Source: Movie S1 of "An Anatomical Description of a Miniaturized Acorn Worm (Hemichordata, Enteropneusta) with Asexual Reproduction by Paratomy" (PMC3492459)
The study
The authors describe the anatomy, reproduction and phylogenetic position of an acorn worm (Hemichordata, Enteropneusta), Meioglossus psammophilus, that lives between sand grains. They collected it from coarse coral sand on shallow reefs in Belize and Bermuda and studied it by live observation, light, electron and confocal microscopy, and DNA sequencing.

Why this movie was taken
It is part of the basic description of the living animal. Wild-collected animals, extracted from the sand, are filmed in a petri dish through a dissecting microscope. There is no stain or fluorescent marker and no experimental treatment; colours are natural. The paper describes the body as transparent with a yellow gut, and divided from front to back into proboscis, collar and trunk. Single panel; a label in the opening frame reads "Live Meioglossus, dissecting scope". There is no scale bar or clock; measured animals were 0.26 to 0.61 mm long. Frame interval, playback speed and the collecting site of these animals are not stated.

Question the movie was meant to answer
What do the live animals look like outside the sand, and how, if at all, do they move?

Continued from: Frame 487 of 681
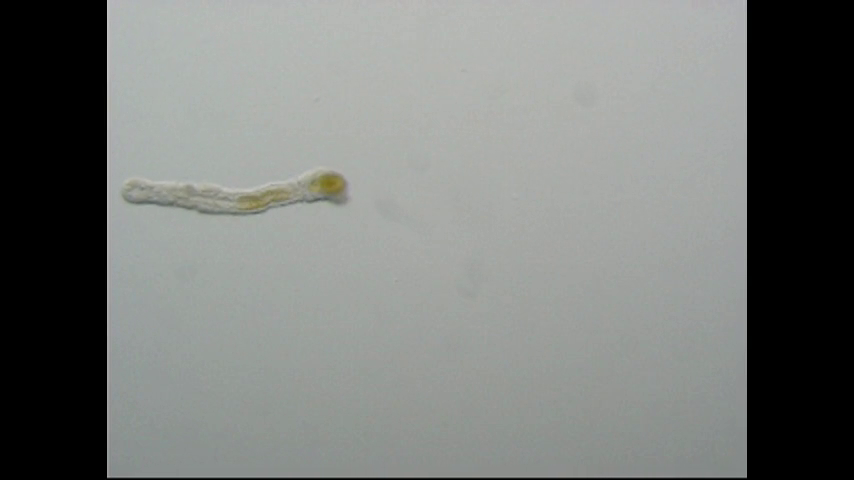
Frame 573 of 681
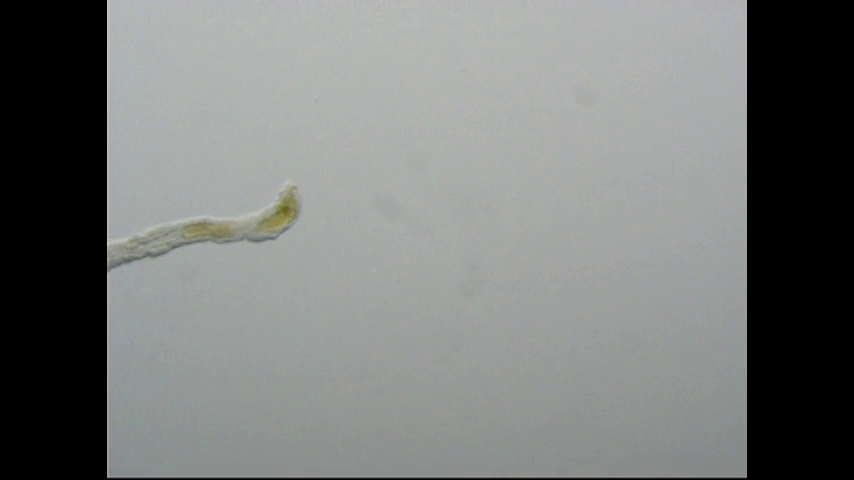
The worm's second stall proves brief. It creeps off proboscis-first, nearly pauses, then moves on somewhat faster. Its rear begins returning to the focal plane during the first creep and finishes only after the pause. Across the interval the front gut stretch advances by little more than a fifth of a body length, far slower than the early glide. Thrust probably still comes from unresolved cilia, now weak or intermittent.

The rear gut regains its long outline in two steps and the clear tail tip reappears, which supports the earlier reading that tilting, not contraction, made it look round. As the worm slows, the body folds at the waist. Later the front swings toward the side opposite the raised tail, making a shallow S, and the bend spreads rearward into the gut behind the waist. Longitudinal muscles on opposite flanks are probably active at different levels. One shifting bend does not amount to undulatory swimming.

The clear section around the waist flexes sharply without separating, so the two halves remain firmly joined. The proboscis has left the field, so the fate of its knob cannot be followed.

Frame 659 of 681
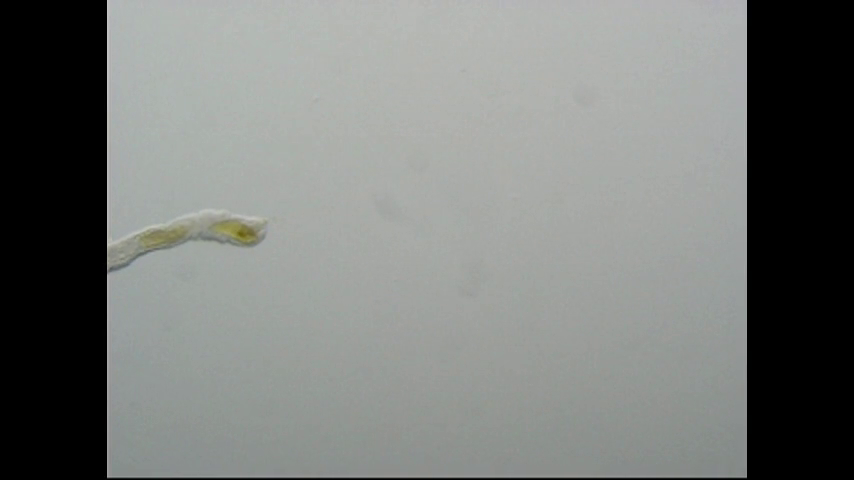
The worm relaxes its raised tail and keeps creeping proboscis-first, with one brief quicker spell. Within about 45 frames the rear bend opens, probably as longitudinal muscles on its inner flank relax. Meanwhile the front flicks toward the side away from the raised tail, so that the visible body briefly forms one smooth curve, and within about ten frames it arches the opposite way at the front gut. That arch then comes to lie around the waist. This single rearward shift slightly qualifies my earlier denial of travelling bends, but it is not repeated and the body advances little. Across the interval the front gut moves less than its own length, and the spacing between the two gut stretches hardly changes. That fits weak thrust from unresolved cilia better than a squeezing cycle, although bending accounts for part of the quicker displacement.

Clear bulges with a step between them show again behind the waist, partly on the arch's outer flank. Compression from bending should fold the inner flank, so this favours a forming proboscis and collar, although general contraction could make them stand out more. The halves remain joined, and the proboscis is still out of view.

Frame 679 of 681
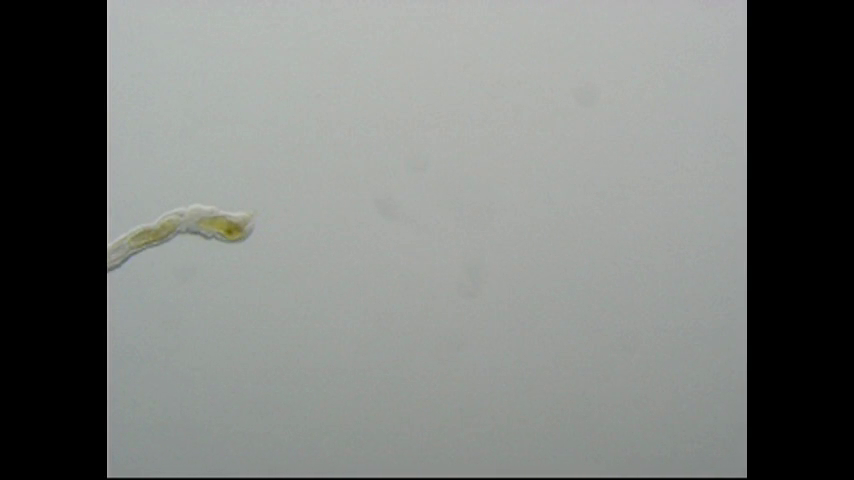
The worm ends the movie still creeping proboscis-first, weakly and without pause. The front gut stretch and dark gut spot advance together by only about 5% of body length over 20 frames, with their spacing almost unchanged and no squeeze passing along the trunk. This again fits low thrust from unresolved cilia. The arch around the waist deepens slightly as the front section tilts more steeply, probably because longitudinal muscles on the inner flank shorten.

Fine puckers mark that inner flank, as compression would produce, while the clear bulge on the outer flank persists behind a distinct waist. Together with the repeated body layout and the close match to a dividing animal filmed in the same study, this makes a rear individual forming by paratomy the likely explanation. The halves never separate in the movie, so the division itself is not seen.

Outside the sand, then, the worm moves itself without sustained undulation: smooth gliding, probably ciliary, alternates with stalls, muscular turns, abrupt folds and proboscis reshaping. No true swimming appears.

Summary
The worm appears to divide its labour: epidermal cilia, never resolved here, probably supply thrust, while muscles acting on fluid-filled coeloms set posture and direction. In frames 1–13 it glides proboscis-first with almost constant length and no travelling squeeze, by about a quarter of a body length per 15 frames. By frame 35 it bends into a C, tightens it, turns and glides off at the same pace until its front has left the view by frame 121. A cut follows, after which the worm looks larger, probably because magnification rose by about a third; matching gut landmarks suggest the same animal. It glides at about half the earlier pace, steering with a shallow bend, and stalls by frame 171 while its proboscis forms a knob and re-elongates. Abrupt folds (frames 173, 229 and 397–401) alternate with opening and rest; the first two tighten further, to a V near frame 175 and a U near frame 233. Gliding resumes between frames 401 and 487, so the stall was reversible, then weakens again. The last frames show slow creeping with the rear trunk bending and relaxing. A waist between two gut stretches persists throughout, and the two halves never separate.

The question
The movie answers this partly. Outside the sand, the animal is a slender, transparent worm with a long, blunt, mobile proboscis, a short collar bounded by two crosswise steps, pigmented gut in two stretches and a clear, waisted zone between them (frames 97, 171 and 193–213). It moves itself: smooth gliding along its own axis, even after its heading changes (frames 1–33, 57–121, 123–157 and 439–475), turning (frames 35–59), and bending or folding nearly in place (frames 173–253 and 397–401). No sustained undulation or true swimming appears. Ciliary propulsion is inferred, because no cilia are visible; it fits the complete ciliation known for Meioglossus (PMC11039715). Speed and size cannot be given without a clock or scale, and probably only one individual is shown. The original species has since been split (PMC11039715), so without a collecting site the exact species is uncertain.

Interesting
First, a clear section precedes pigmented gut on both sides of the persistent waist, with two lobes behind it in frames 253–397 and bulges again in 601–679. This is probably paratomy, a rear individual forming its own proboscis and collar before separation: a dividing animal in another movie of the study looks the same, and Meioglossus is known to divide this way (PMC11039715). Confidence is fairly high, though contraction may exaggerate the lobes and separation is not seen. Isolating waisted worms until they separate, and staining nuclei, dividing cells, nerves and muscle, would test it.

Second, the proboscis reversibly rounds into a knob, once during steady gliding (frames 103–107) and once at a stall (159–163), with milder rounding near frame 487, so it is not tied to stopping. Its coelom is lined by longitudinal muscles encircled by circular ones (PMC11039715), which could shorten and lengthen it. Probing or anchoring between grains is a guess. Filming worms in transparent artificial pores would test it.

Third, gliding stops and restarts, and rapid folds mostly hinge at the front gut stretch. Neural control of cilia alongside regional muscle contraction could explain this; confidence is low, because mucus adhesion could contribute. High-speed imaging of cilia with tracer particles during stalls, plus muscle relaxants, would separate these.

